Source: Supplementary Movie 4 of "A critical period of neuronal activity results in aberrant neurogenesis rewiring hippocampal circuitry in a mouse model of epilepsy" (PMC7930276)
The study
The authors examine neurons born in the adult mouse dentate gyrus (adult-born granule cells), using retroviruses that infect dividing cells. They compare sham mice with mice given pilocarpine, which induces status epilepticus and models temporal lobe epilepsy, and test what early activity does to these neurons.

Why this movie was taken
It is the baseline recording, before any drug, from a pilocarpine-treated mouse. Retrovirus made newborn cells express the calcium sensor GCaMP6f (green, brighter when calcium rises); they are about 2 weeks old. The tissue is a live 250 µm horizontal hippocampal slice, imaged by widefield fluorescence at room temperature. The methods give 2 frames per s and a 60 s baseline; the file has 59 frames and no printed clock, so its real frame interval is unsure. Single panel; scale bar 30 µm.

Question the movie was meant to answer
What does the calcium signal in 2-week-old adult-born granule cells look like over time after pilocarpine, with no drug added?

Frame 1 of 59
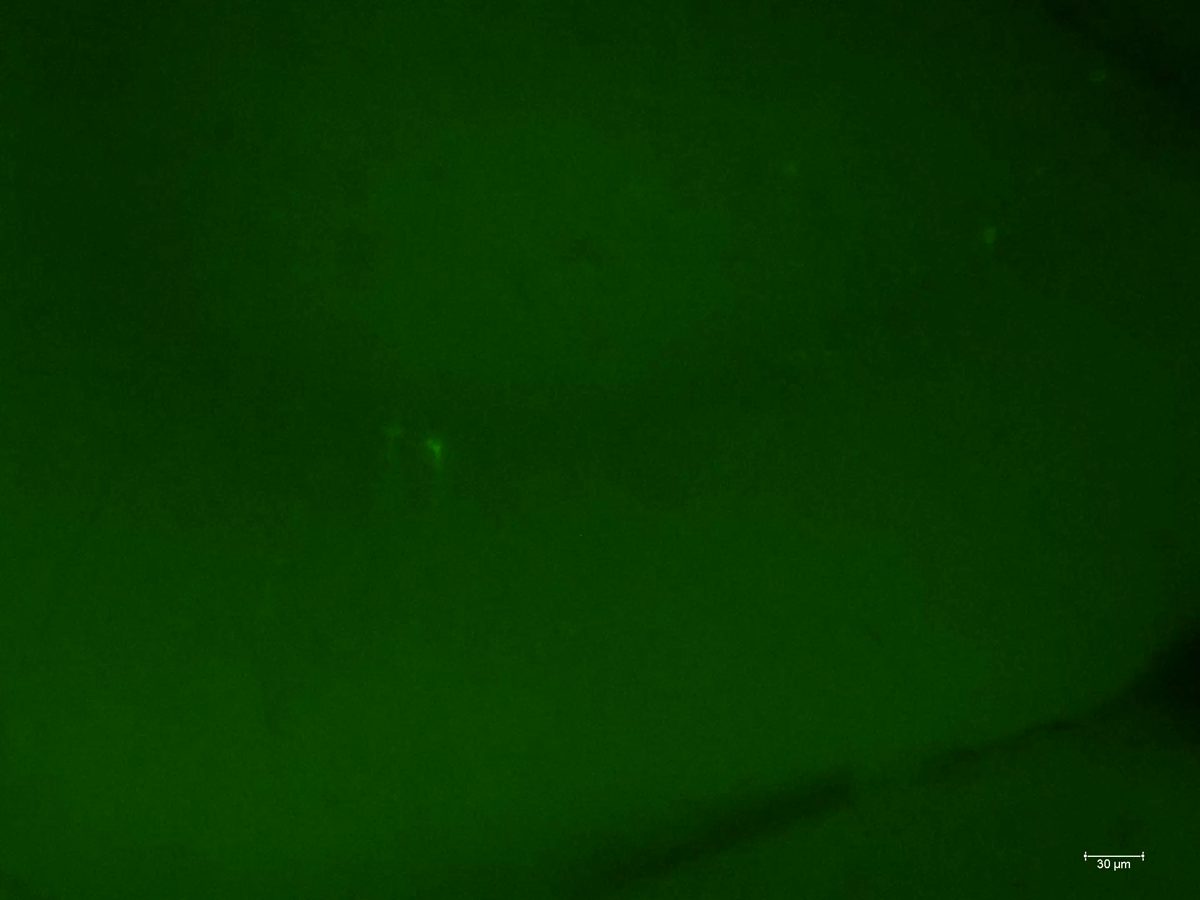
Adult-born granule cells arise from dividing progenitors at the inner edge of the dentate granule cell layer and send a dendrite through that layer toward the molecular layer. In other work, cells about 2 weeks old have high input resistance and receive mostly GABAergic input, which can still depolarize them because their internal chloride is high; glutamatergic input from the entorhinal cortex is only beginning to arrive. Depolarization opens voltage-gated calcium channels, and the calcium that enters supports survival, dendrite growth and synaptic integration. Pilocarpine-induced status epilepticus disturbs the surrounding network, so this baseline asks how calcium behaves in such young cells without added drug.

Only the few cells that took up retrovirus while dividing carry GCaMP6f, and here two neighbours stand out. The brighter has a compact soma, roughly 10 µm across, tapering into a short process; the dimmer one sends a faint process in a similar direction. These are probably apical dendrites, and the dark cleft beyond them may be the hippocampal fissure, which would fit. The brighter cell may hold more calcium, but more sensor or better focus would look the same, so one frame cannot separate rest from a transient. The diffuse glow is probably autofluorescence and out-of-focus light.

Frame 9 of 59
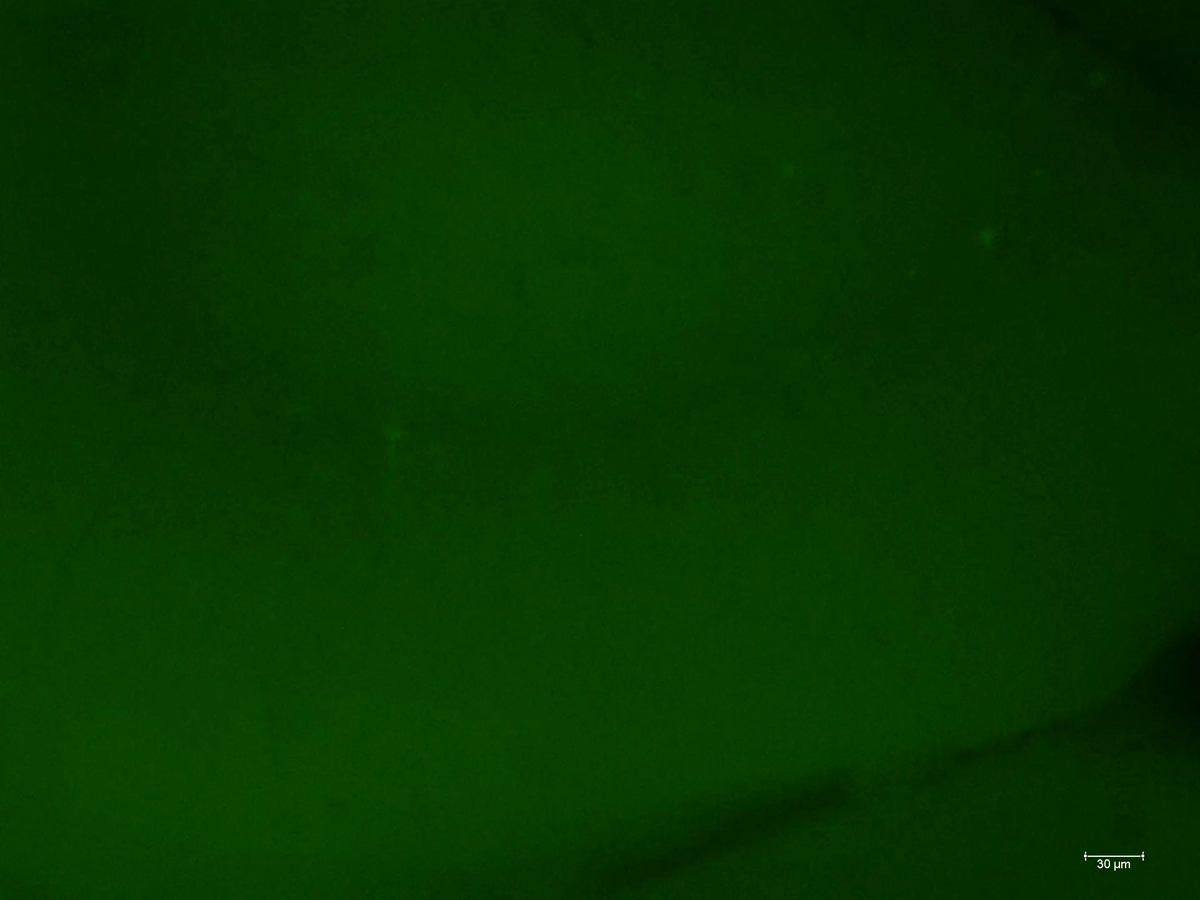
The brighter young granule cell was caught during a calcium transient that was still building, and it has now returned close to rest. Its soma brightens a little further from frame 1 to 2, keeps under a third of that peak above rest by frame 4, and almost merges with the background by frame 9. The neighbour about 20 µm away keeps its faint soma and process throughout, which argues against a focus shift, dimmer illumination or general bleaching. This settles the first note's doubt: the extra brightness was mainly calcium, not more sensor.

The decline probably reflects calcium channels closing while pumps and exchangers move calcium out of the cytosol and into stores. The signal halves about every 1.3 frames, or 0.7 s at 2 frames per second. GCaMP6f halves in roughly 0.1 s after one to ten spikes in fine cerebellar axon terminals (PMC12045362), though a soma clears more slowly. A burst or sustained depolarization is therefore likelier than one spike, with room temperature slowing clearance. The onset preceded the recording, so the trigger, whether GABA, glutamate or intrinsic firing, is unknown. The neighbour's silence suggests that this event was not shared by both cells.

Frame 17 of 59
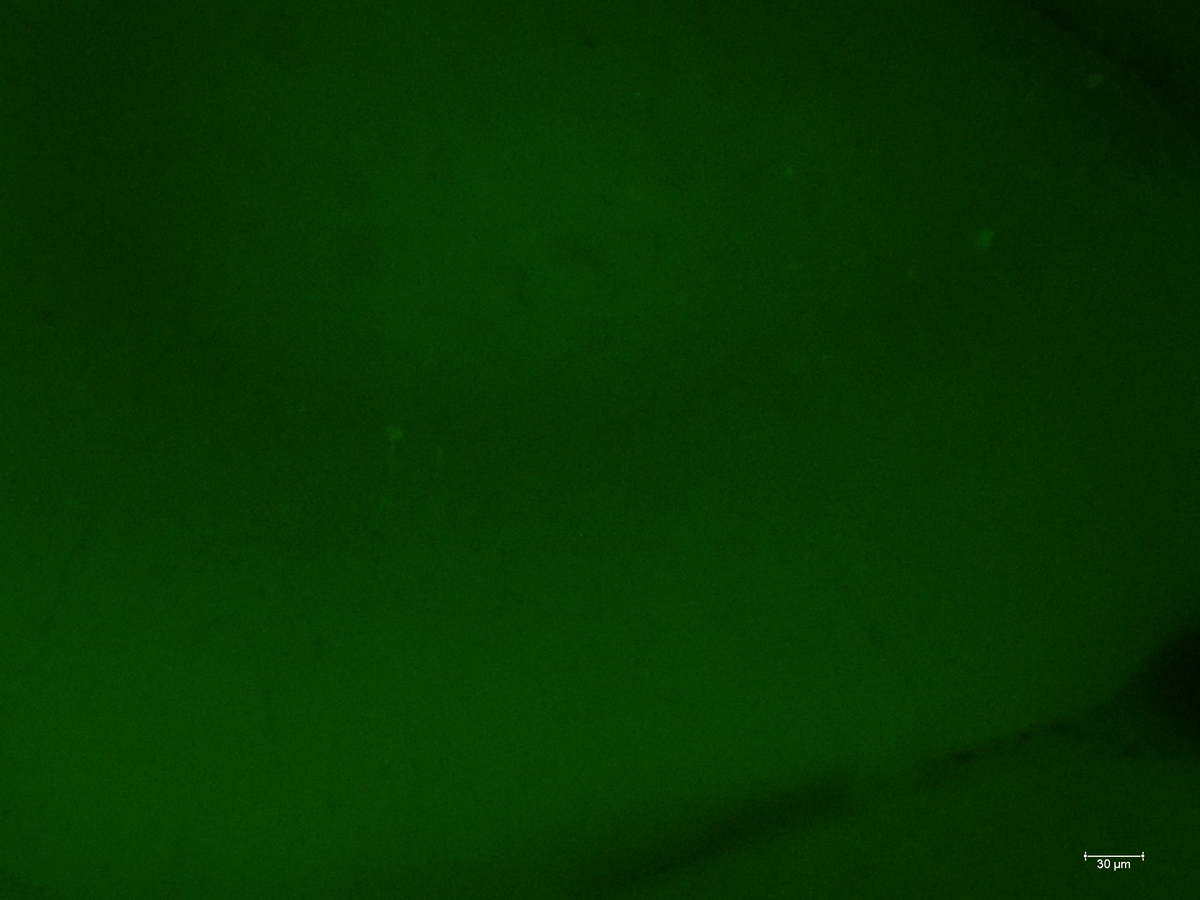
Both young granule cells stay quiet over this interval, about 4 s if the rate is 2 frames per second. The cell that had the transient remains barely distinguishable from the surrounding tissue. Its neighbour keeps a faint soma, with only frame-to-frame flicker there and in its weak process. The few small bright spots elsewhere, which could be other labelled cells or autofluorescent debris, show no clear transient either.

The lack of a rebound means the first cell has probably cleared its calcium load and settled near its resting level, so the earlier event looks like a discrete episode rather than part of rapid, continuous firing. GCaMP6f is dim at resting calcium, which explains why a healthy labelled cell can nearly disappear between events. Quiet here does not prove electrical silence, because small subthreshold depolarizations or single spikes could fall below what widefield imaging detects against this background glow.

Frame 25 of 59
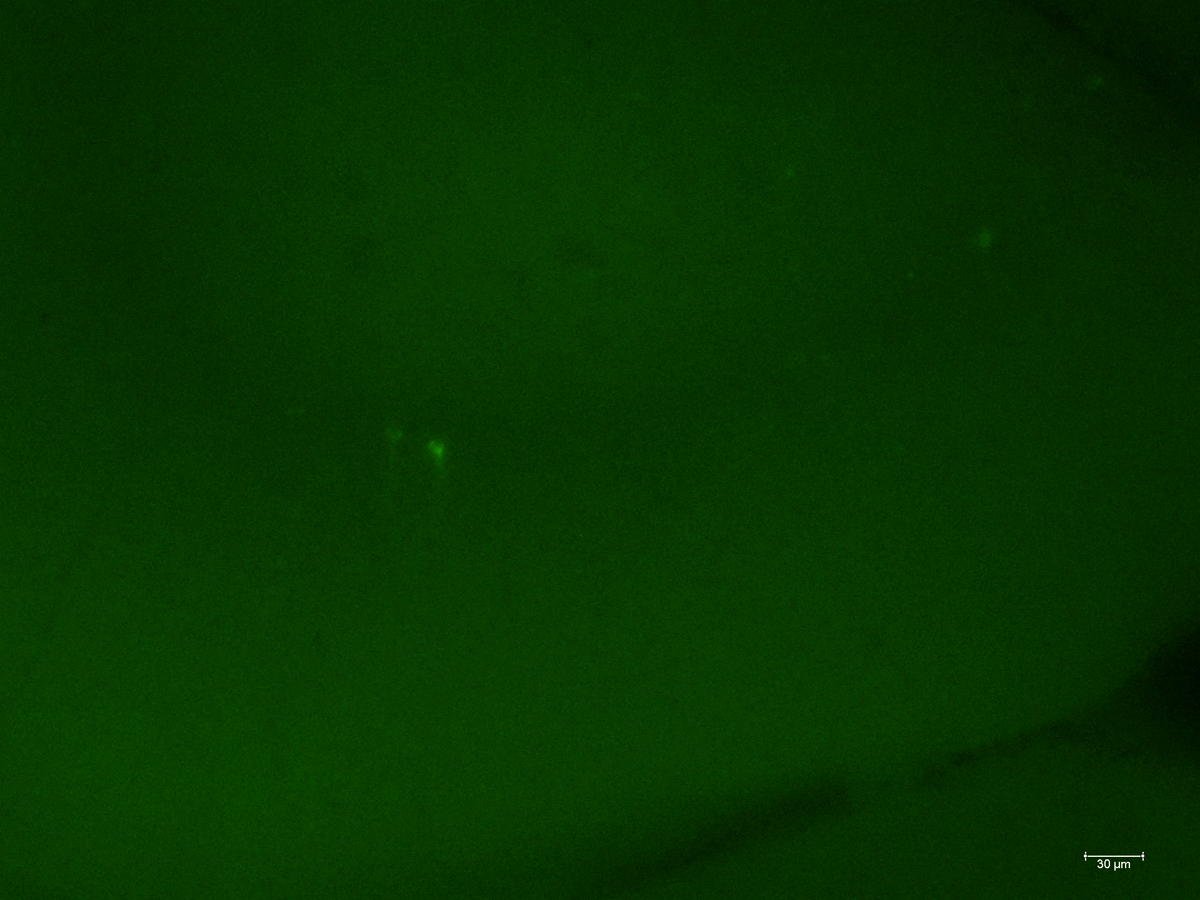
The same young granule cell enters a second calcium transient, so its activity recurs without added drug. It is still at rest in frame 22, is already bright in frame 23, reaches its height in frame 24 and holds it through frame 25. Most of the rise therefore fits within one frame interval (0.5 s at 2 frames per second), while the earlier event needed about six frames to fade. That is expected if depolarization opens voltage-gated calcium channels quickly while clearance takes longer. The start of its process is at full height by frame 23, while the soma gains about half as much again by frame 24. Calcium may enter the dendrite first, or simply rise faster in its smaller volume; this sampling cannot say which.

The neighbour shows no matching rise, which again argues against a focus or illumination change and against a strong input shared by both cells at this moment. A burst of spikes is the likeliest cause, driven by this cell's own synaptic input or intrinsic excitability, but calcium alone cannot distinguish these. Attributing the recurrence to pilocarpine would require sham recordings.

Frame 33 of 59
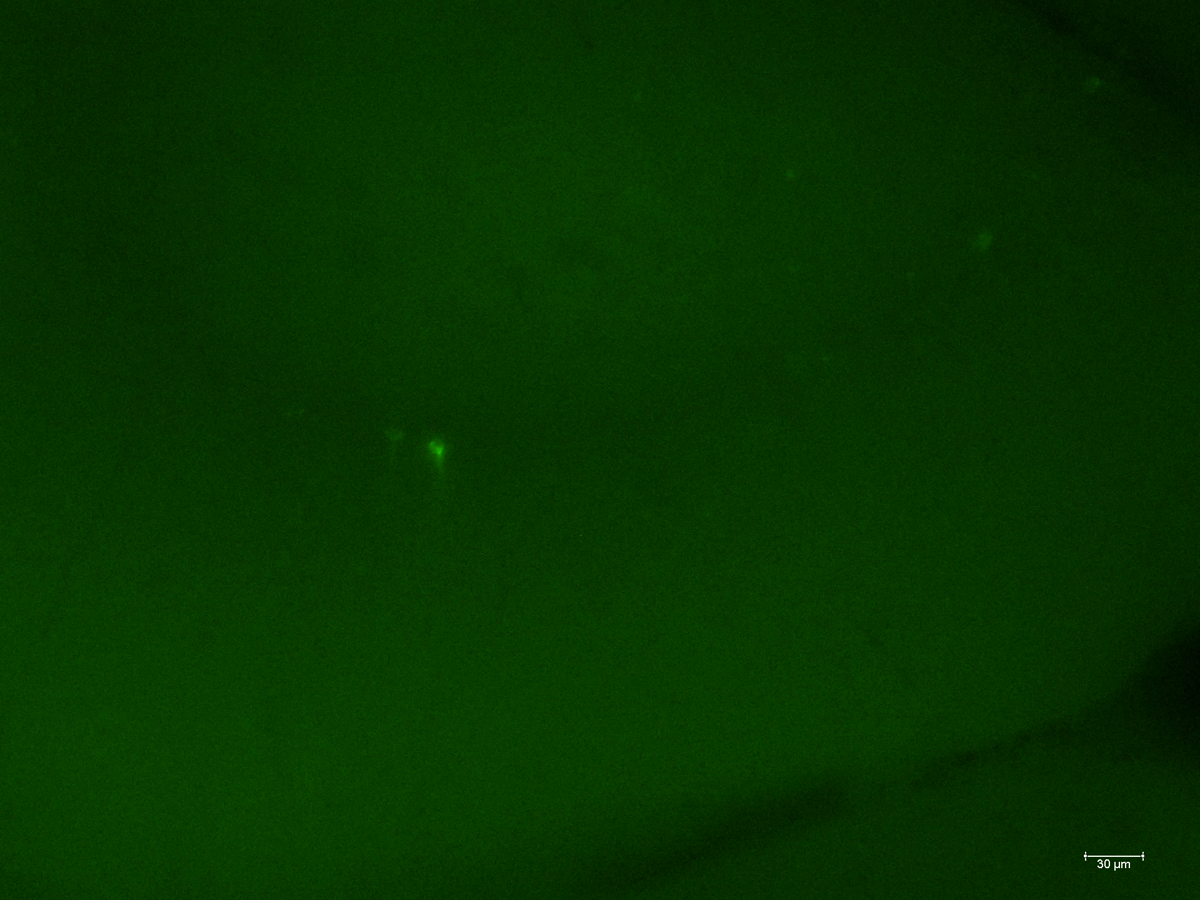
The young granule cell does not simply recover from its second transient: its calcium dips, then climbs higher than before and stays up. Its soma loses nearly half its signal between frames 25 and 26, while its process almost vanishes; both recover by frame 27 and exceed their earlier level from frame 28 to 33. That fall is about as fast as the decay of the first event, so entry probably paused for about one frame. Holding the level for about 2.5 s at 2 frames per second probably needs continuing entry, from repeated spiking or prolonged depolarization, perhaps with release from stores. High input resistance would let modest synaptic current sustain this.

The neighbour is not wholly silent. Its soma brightens by about a third at frame 28 and fades back over about five frames, just as the active cell climbs. Light spilling from the active cell is unlikely, because the neighbour fades while that cell stays bright. Both may have received a common input that only one converted into a lasting response, although one coincidence cannot show this. A separate, probably labelled body nearly 400 µm away also flickers up at frame 32 and fades.

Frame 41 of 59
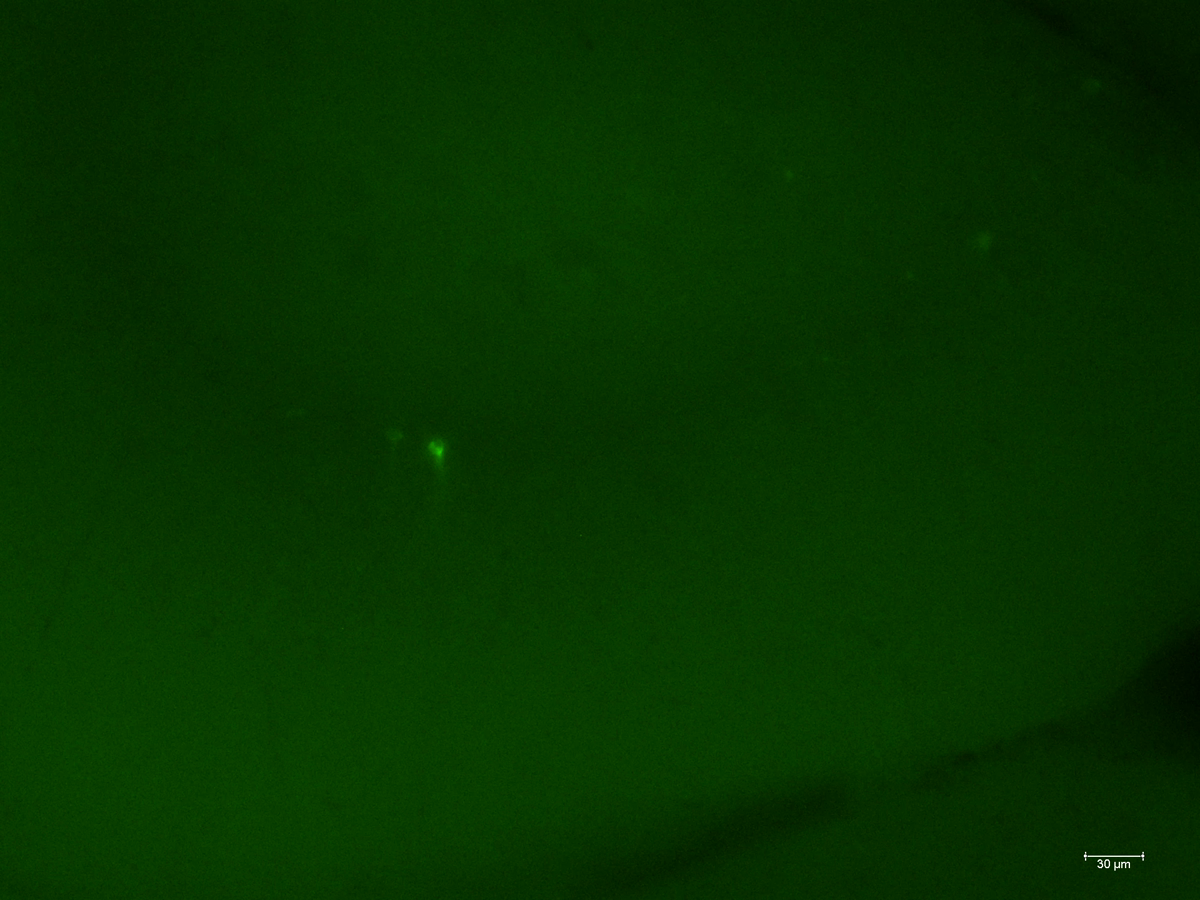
The young granule cell climbs a little further and then holds its calcium high, so the second event is now a long plateau. Its soma gains about a seventh from frame 33 to 37, then stays almost flat to frame 41, and the proximal process stays bright, while the neighbour remains faint. The signal has been high for about 6.5 s since frame 28 at 2 frames per second, or nearer 13 s if the 59 frames span the full 60 s baseline, in which case my earlier durations double.

Because this cell shed signal quickly before, entry or store release probably keeps balancing extrusion, through repeated spiking or maintained depolarization. Such a level top could also mean that the sensor is near its ceiling. Slice damage could hold calcium up too, but the earlier returns toward rest argue against irreversible overload. The soma's darker centre probably marks the nucleus, from which GCaMP6f is normally largely excluded, and the bright dendrite base probably reflects thicker cytoplasm there rather than a local calcium source.

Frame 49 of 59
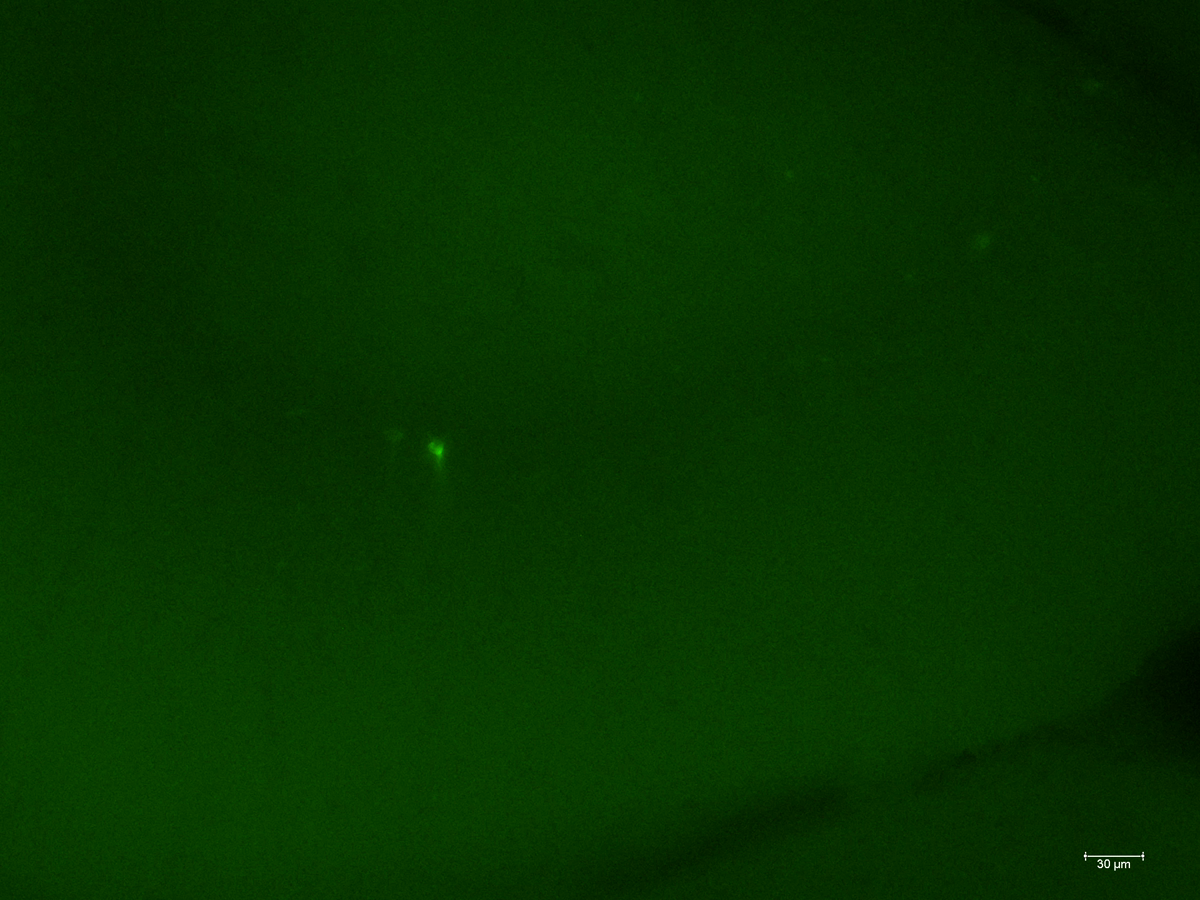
The young granule cell keeps its calcium high, and nothing new begins: its soma and proximal process stay bright from frame 41 to 49 with only flicker, while the neighbour stays faint. The plateau has now lasted about 10 s since frame 28 at 2 frames per second, or about 21 s if the file spans the full 60 s baseline.

That duration narrows the likely causes. In other work, young granule cells have low-threshold T-type calcium channels that help trigger spikes, but these mostly inactivate within tens of milliseconds, so they are unlikely to sustain the plateau alone. Repeated spiking or slowly inactivating L-type channels are better candidates. The lack of visible steps does not mean entry is constant, because GCaMP6f decays slowly enough to fuse closely spaced spikes, and near saturation it would hide further rises. Tonic depolarization by ambient GABA could contribute, but the quiet neighbour suggests that something specific to this cell matters, unless that neighbour is simply less responsive or poorly labelled.

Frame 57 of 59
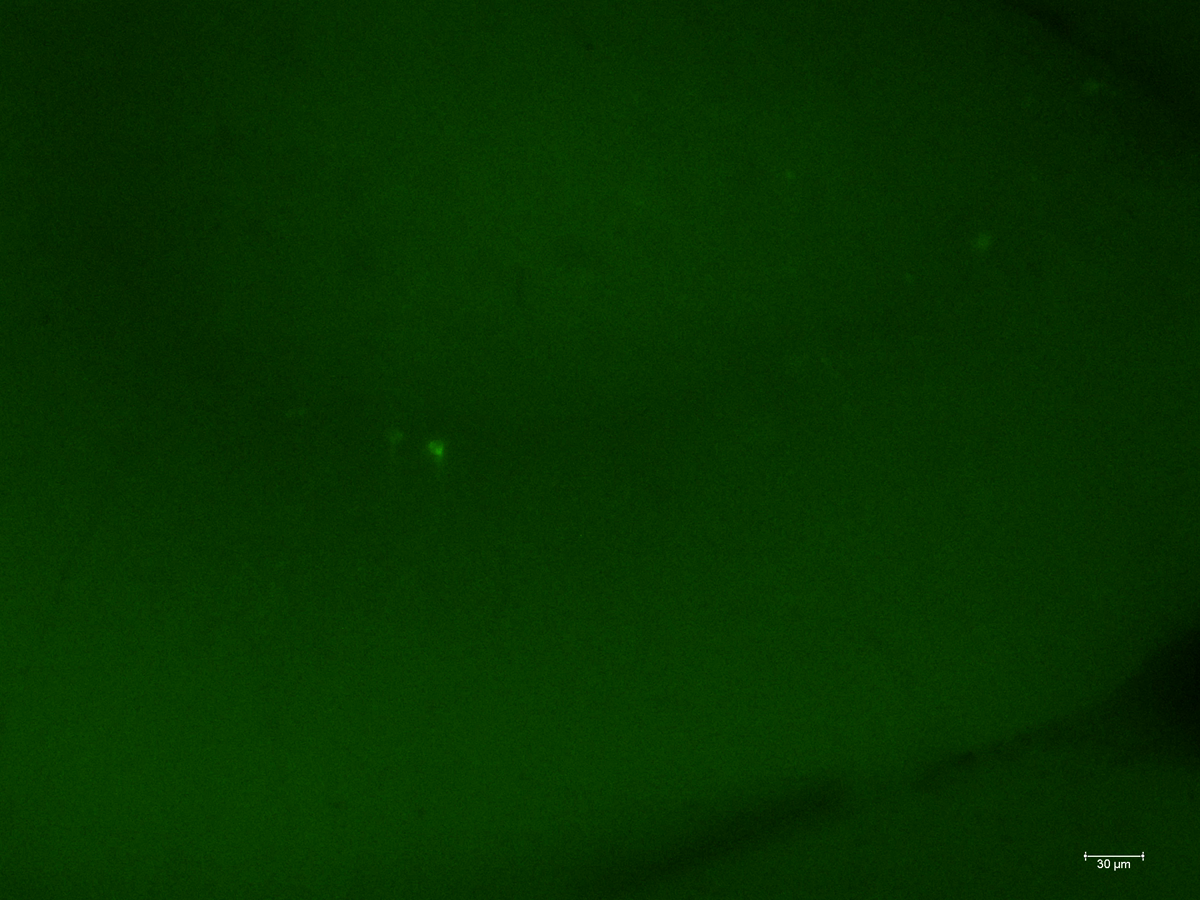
The young granule cell is coming down from its long calcium plateau, so extrusion now probably outpaces calcium entry. Its soma dips briefly at frame 52, recovers by frame 53, holds through frame 55, and then falls to about three fifths of the plateau by frame 57. The neighbour keeps its faint level, so focus loss or a lamp change is unlikely, and gradual bleaching fits poorly with a drop this late and this quick.

The high level lasted about 13.5 s from frame 28 at 2 frames per second, or about 27 s if the file spans 60 s. Spiking or depolarization has probably slowed or stopped, perhaps because synaptic drive ended, sodium channels inactivated or calcium-activated potassium channels repolarized the cell. The process falls first: at frame 56 it has dropped to about a third of its plateau, while the soma keeps four fifths, and at frame 52 it also dipped more deeply. This fits a thin dendrite, with more membrane per volume, clearing calcium sooner; a sensor near its ceiling in the soma could add to the difference. The fall further weakens the idea of irreversible overload, but the soma is still above rest, so recovery is incomplete.

